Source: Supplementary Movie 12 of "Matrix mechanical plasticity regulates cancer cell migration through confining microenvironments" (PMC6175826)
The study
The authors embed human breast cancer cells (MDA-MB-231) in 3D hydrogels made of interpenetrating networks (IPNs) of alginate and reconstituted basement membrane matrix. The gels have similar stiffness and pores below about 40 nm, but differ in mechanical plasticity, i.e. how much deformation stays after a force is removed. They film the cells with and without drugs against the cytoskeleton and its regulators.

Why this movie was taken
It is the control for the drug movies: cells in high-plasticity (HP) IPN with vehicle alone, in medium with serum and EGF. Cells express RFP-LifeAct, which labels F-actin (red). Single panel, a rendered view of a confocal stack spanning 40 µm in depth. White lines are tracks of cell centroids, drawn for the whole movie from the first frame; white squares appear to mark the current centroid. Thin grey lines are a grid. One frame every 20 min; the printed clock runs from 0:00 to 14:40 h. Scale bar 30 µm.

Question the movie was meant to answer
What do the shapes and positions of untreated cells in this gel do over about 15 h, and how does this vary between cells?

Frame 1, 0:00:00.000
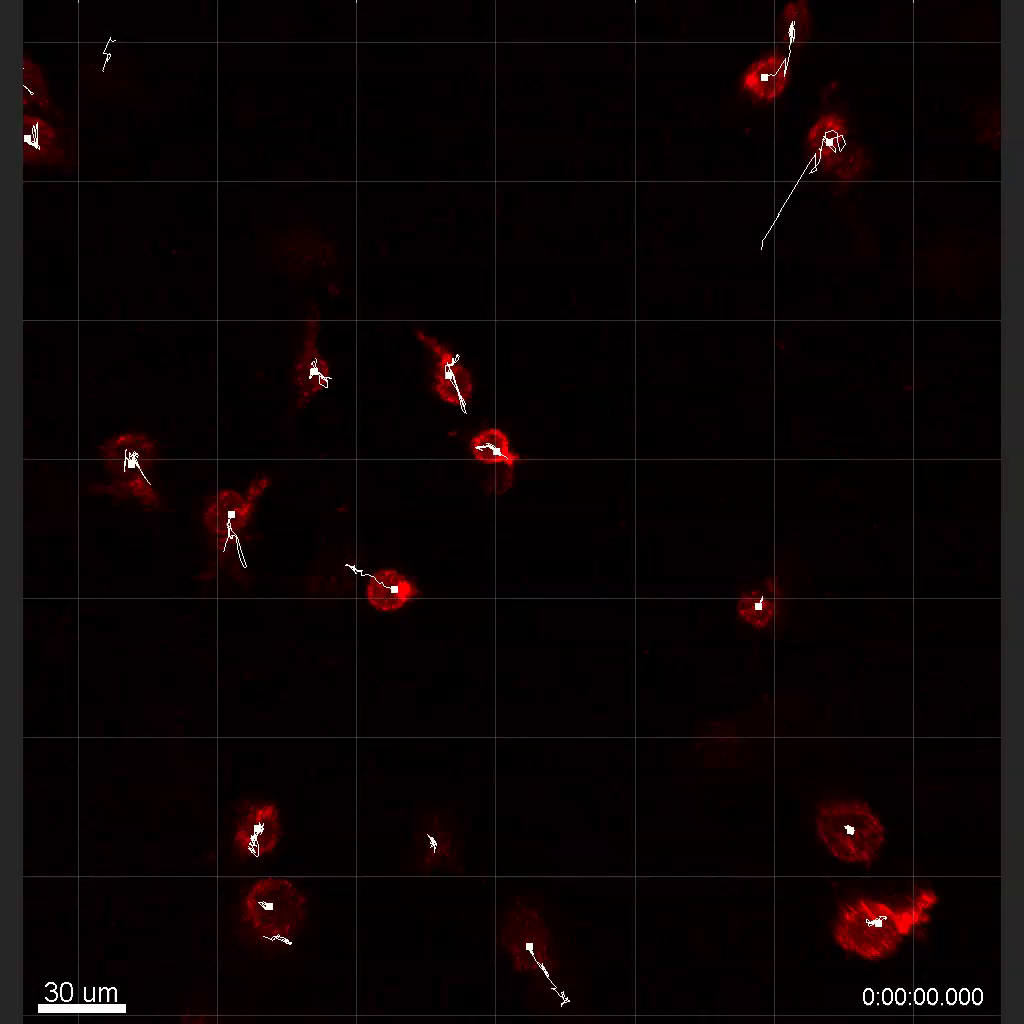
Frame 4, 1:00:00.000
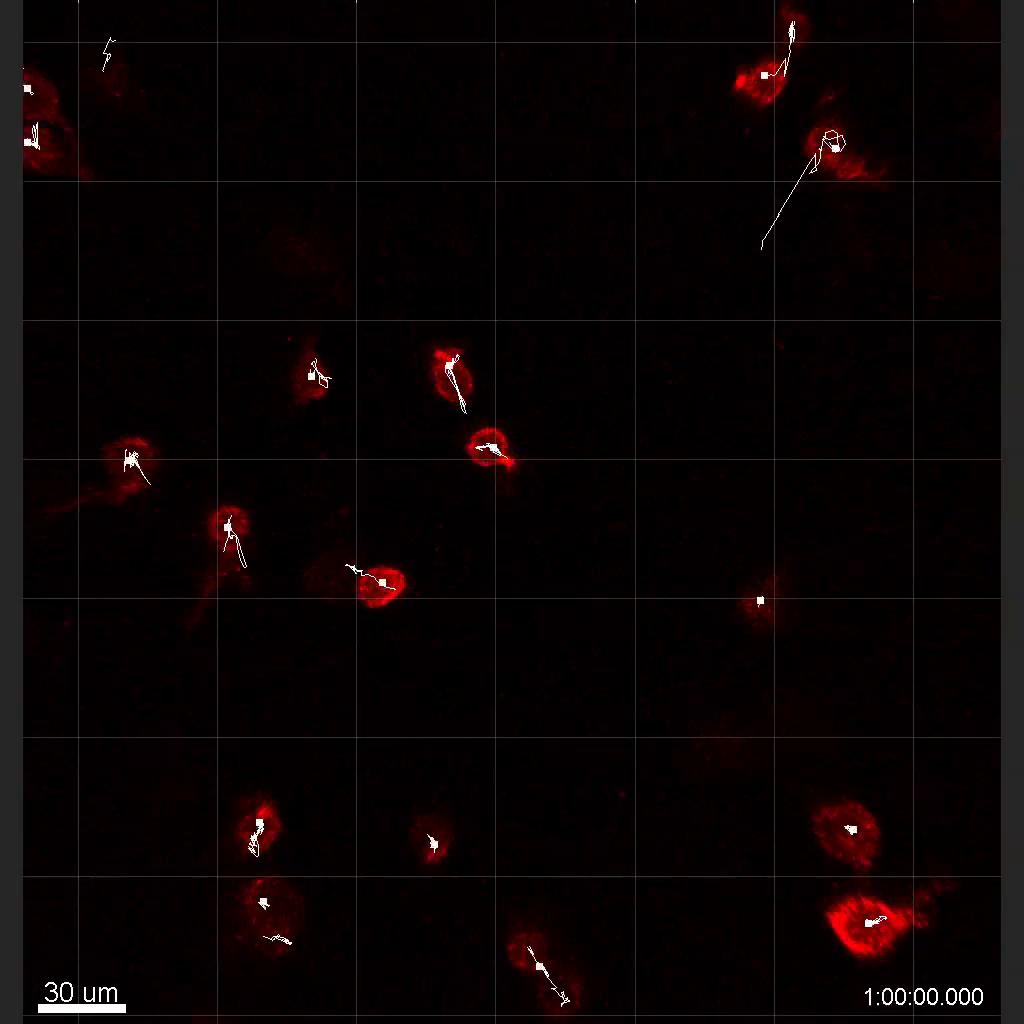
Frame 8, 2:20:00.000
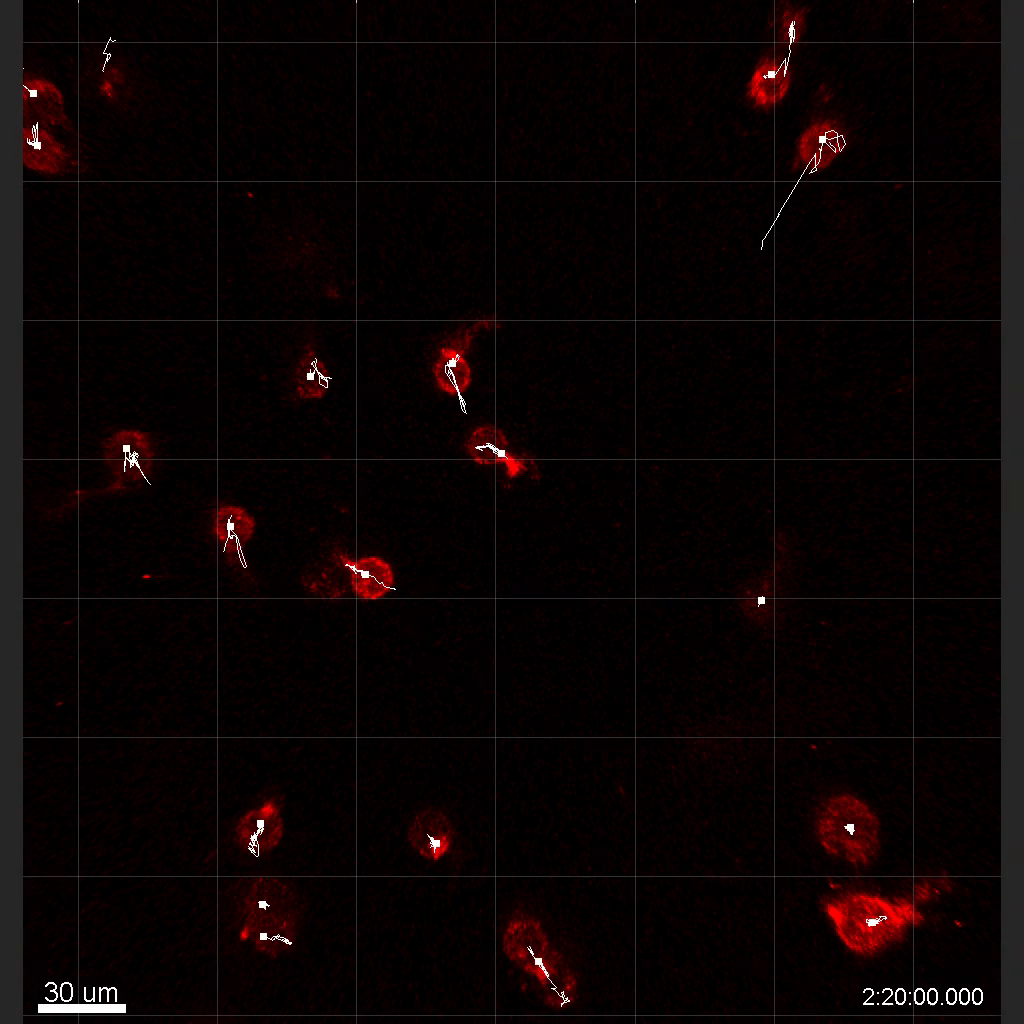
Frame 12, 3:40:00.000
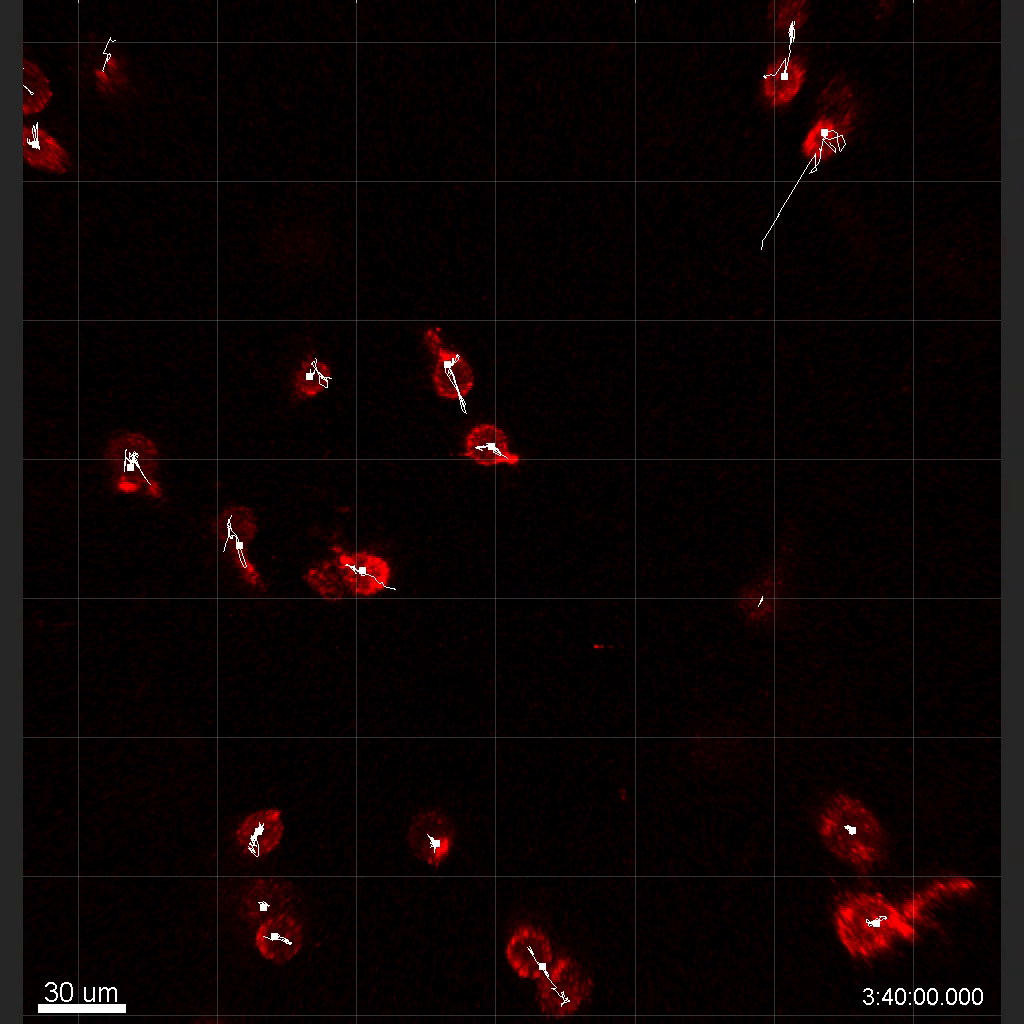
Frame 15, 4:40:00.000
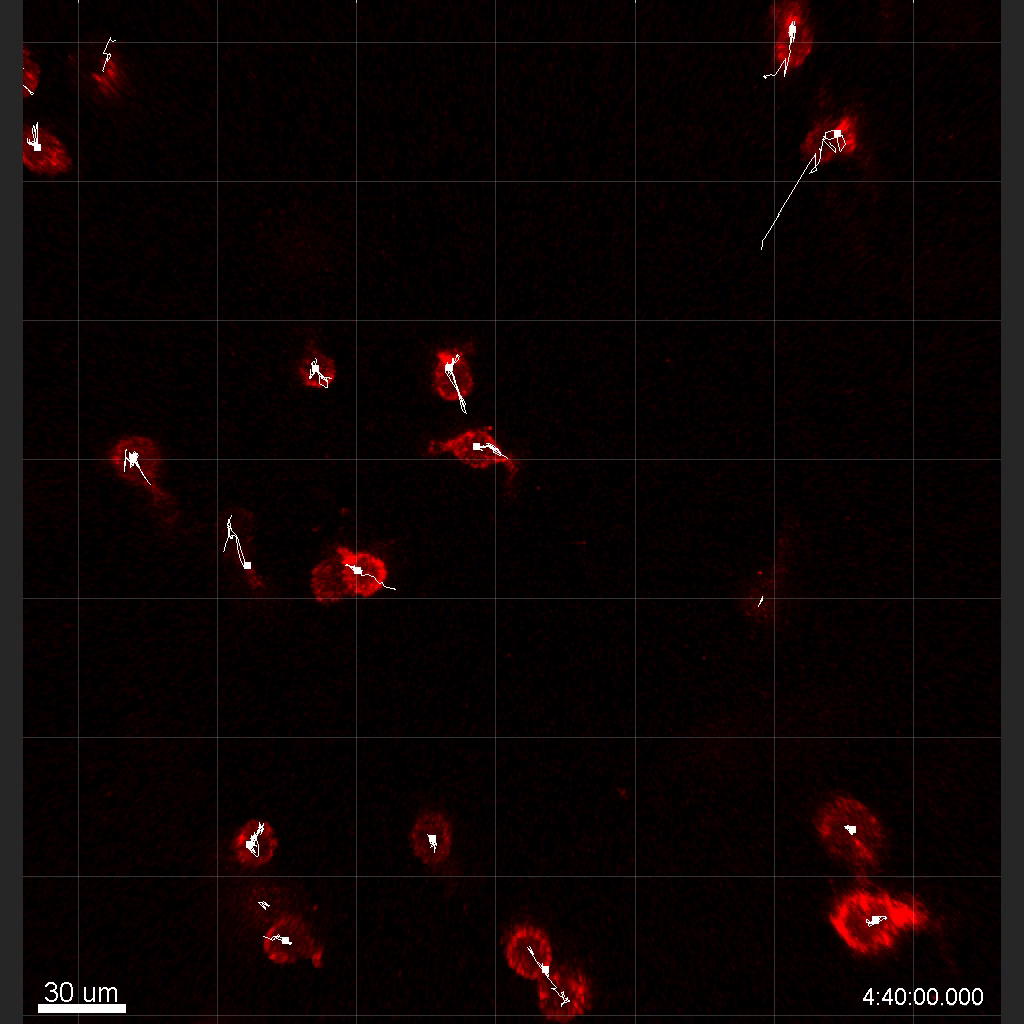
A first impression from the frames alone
A cell's body signal disappears for over two hours and returns almost in place, while a hazy streak marks one side. Seen: the rounded body is visible up to 7:20, fades by 7:40, and is nearly absent from 8:20 to 10:00, leaving only a hazy streak reaching away from the central group. From 10:20 to 11:00 a rounded, rimmed body reappears within a few micrometres of the old site and looks somewhat larger and rounder. A faint streak lay on the same side at 0:00–0:20. Inference: the body may have moved along an arm that runs partly in depth and then backed out. That would be a reversible excursion, which a lateral centroid track cannot show. Alternatively, cortical F-actin was temporarily lost or moved into the arm. If it was an excursion, bodies do enter their arms more often than the flat view suggests, and they can return.

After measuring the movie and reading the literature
Cell body dims while its arm brightens
A cancer cell that seemed to vanish for two hours had stayed put: its round outline remained visible while its body's actin signal fell to about a third and an arm brightened, and in one neighbouring cell a similar change pulled the tracking marker about 15 micrometres although the body hardly moved.

Two limits come first. Nothing in the movie shows depth, nucleus or cytoplasm, so the cause cannot be tested here; and a general test of body signal against surrounding signal came out against a general rule (4 of 12 cells negative, median +0.11; the target itself +0.10).

The first reader saw a small cell disappear between about 8:00 and 10:00 and return, and suggested that the body had slipped along an arm in depth and backed out. The dimming is real; the disappearance is not. With gain raised, a round outline stays at the old place. Its amplitude falls from 73 to 23 grey levels and returns to about 70, while its width stays near 13-15 µm and its edge at 1.5-2.8 µm. Objects that look out of focus have edges of 7-19 µm by the same fit. A bright neighbour did not dim. So the body probably stayed.

Meanwhile the streak on one side doubled; in a box placed on it, arm and body are opposed during the event (rho -0.64), weakly over the whole movie (-0.31). Of 13 bright non-migrating cells, two show a recovered dip above half. The other is clearer: its ring falls from 100 to 19 and returns to 103 within about 3 µm, with an arm out. Yet its arm faded while the body was still dim, and the target's summed signal was not conserved. One cell in Movie 1 shows a body present in bright field while its LifeAct drops to about half with the arm out. Drug movies gave 0 of 10 and 1 of 29, not a significant difference.

My reading is that actin signal leaves a stationary body during an arm cycle. Movement of F-actin into the arm is inference; loss in place and a partial axial shift remain open.

One practical point rests on one cell: between frames 8 and 15 its marker moved 14.5 µm and its ring about 1 µm. The other two markers measured stayed below 14 µm. The paper tracked LifeAct surfaces, excluded poorly segmented cells and used a threshold of about 14 µm. Whether this cell was counted is unknown, and nothing here challenges the migration differences in Fig. 4a.

The paper already shows repeated extension and retraction by cells that stay (Figs 2i, 3, 5). What is left is the body's dimming and a caution about tracks: a modest addition.

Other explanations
1) Body travels along the arm in depth and backs out (first reader's lead): about 7%. For: bodies do move into protrusions in this gel (Fig. 2i) and no z data exist. Against: disc does not move, shrink or blur; in Fig. 2i the rear shrinks as the cell leaves; and the cavity left in Fig. 4h shows little visible LifeAct, against the ring being the lining of an empty cavity.
2) Partial axial shift of cell, gel or stage: about 15%. For: signal sum not conserved, slow rises and falls in several cells, arm hazier than body. Against: sharp edge, constant width, undimmed neighbour, two cells dim at different times.
3) LifeAct or F-actin loss in the body without transfer to the arm: about 11%. For: points a-c above. Against: timing with the arm within the event window.
4) Bleaching, compression or display scaling: about 2%. Background and a bright neighbour steady through the event; the noise change at frames 11-12 is not near it.

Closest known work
Nearest: PMC6175826 (source; opened): same cells and gel, extension-retraction cycles of actin-rich protrusions by stationary cells. Left as new: the body's LifeAct drop in place (2 cells here) and one marker excursion with a still body.
PMC9982589 (opened, passages): protrusion cycles of glioma cells on fibres, body and nucleus displacement compared; no body dimming in passages read.
PMC6158345 (review; opened, passages): 3D actin protrusions, nuclear pistoning; no reversible body dimming found.
PMC8786978 (not opened; abstract): model of invadopodia protrusion-retraction.
PMC6627020 (not opened; abstract): nuclear deformation and recoil in pores.
Searches 30, 31, 32, 35, 36, 39 returned no direct match; this is a limited search.

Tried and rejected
Body absent: rejected at higher gain. Defocus: not supported by edge widths, with defocused objects detected. Global drift or bleaching: neighbour steady. Conserved transfer of signal: not supported. General body-arm opposition: not supported (4 of 12 negative). Latrunculin control for the same annulus: 1 of 10 negative, median +0.56, but that movie bleaches, which itself drives positive values, so it is no clean control. Dip survey: a migrating cell and faint or near-background sites were discarded; the drug difference is not significant. Marker check on three cells: target 11.3 µm and central cell 11.5 µm maximum pairwise, below 14 µm; only the neighbour (18.6 µm) exceeds it.

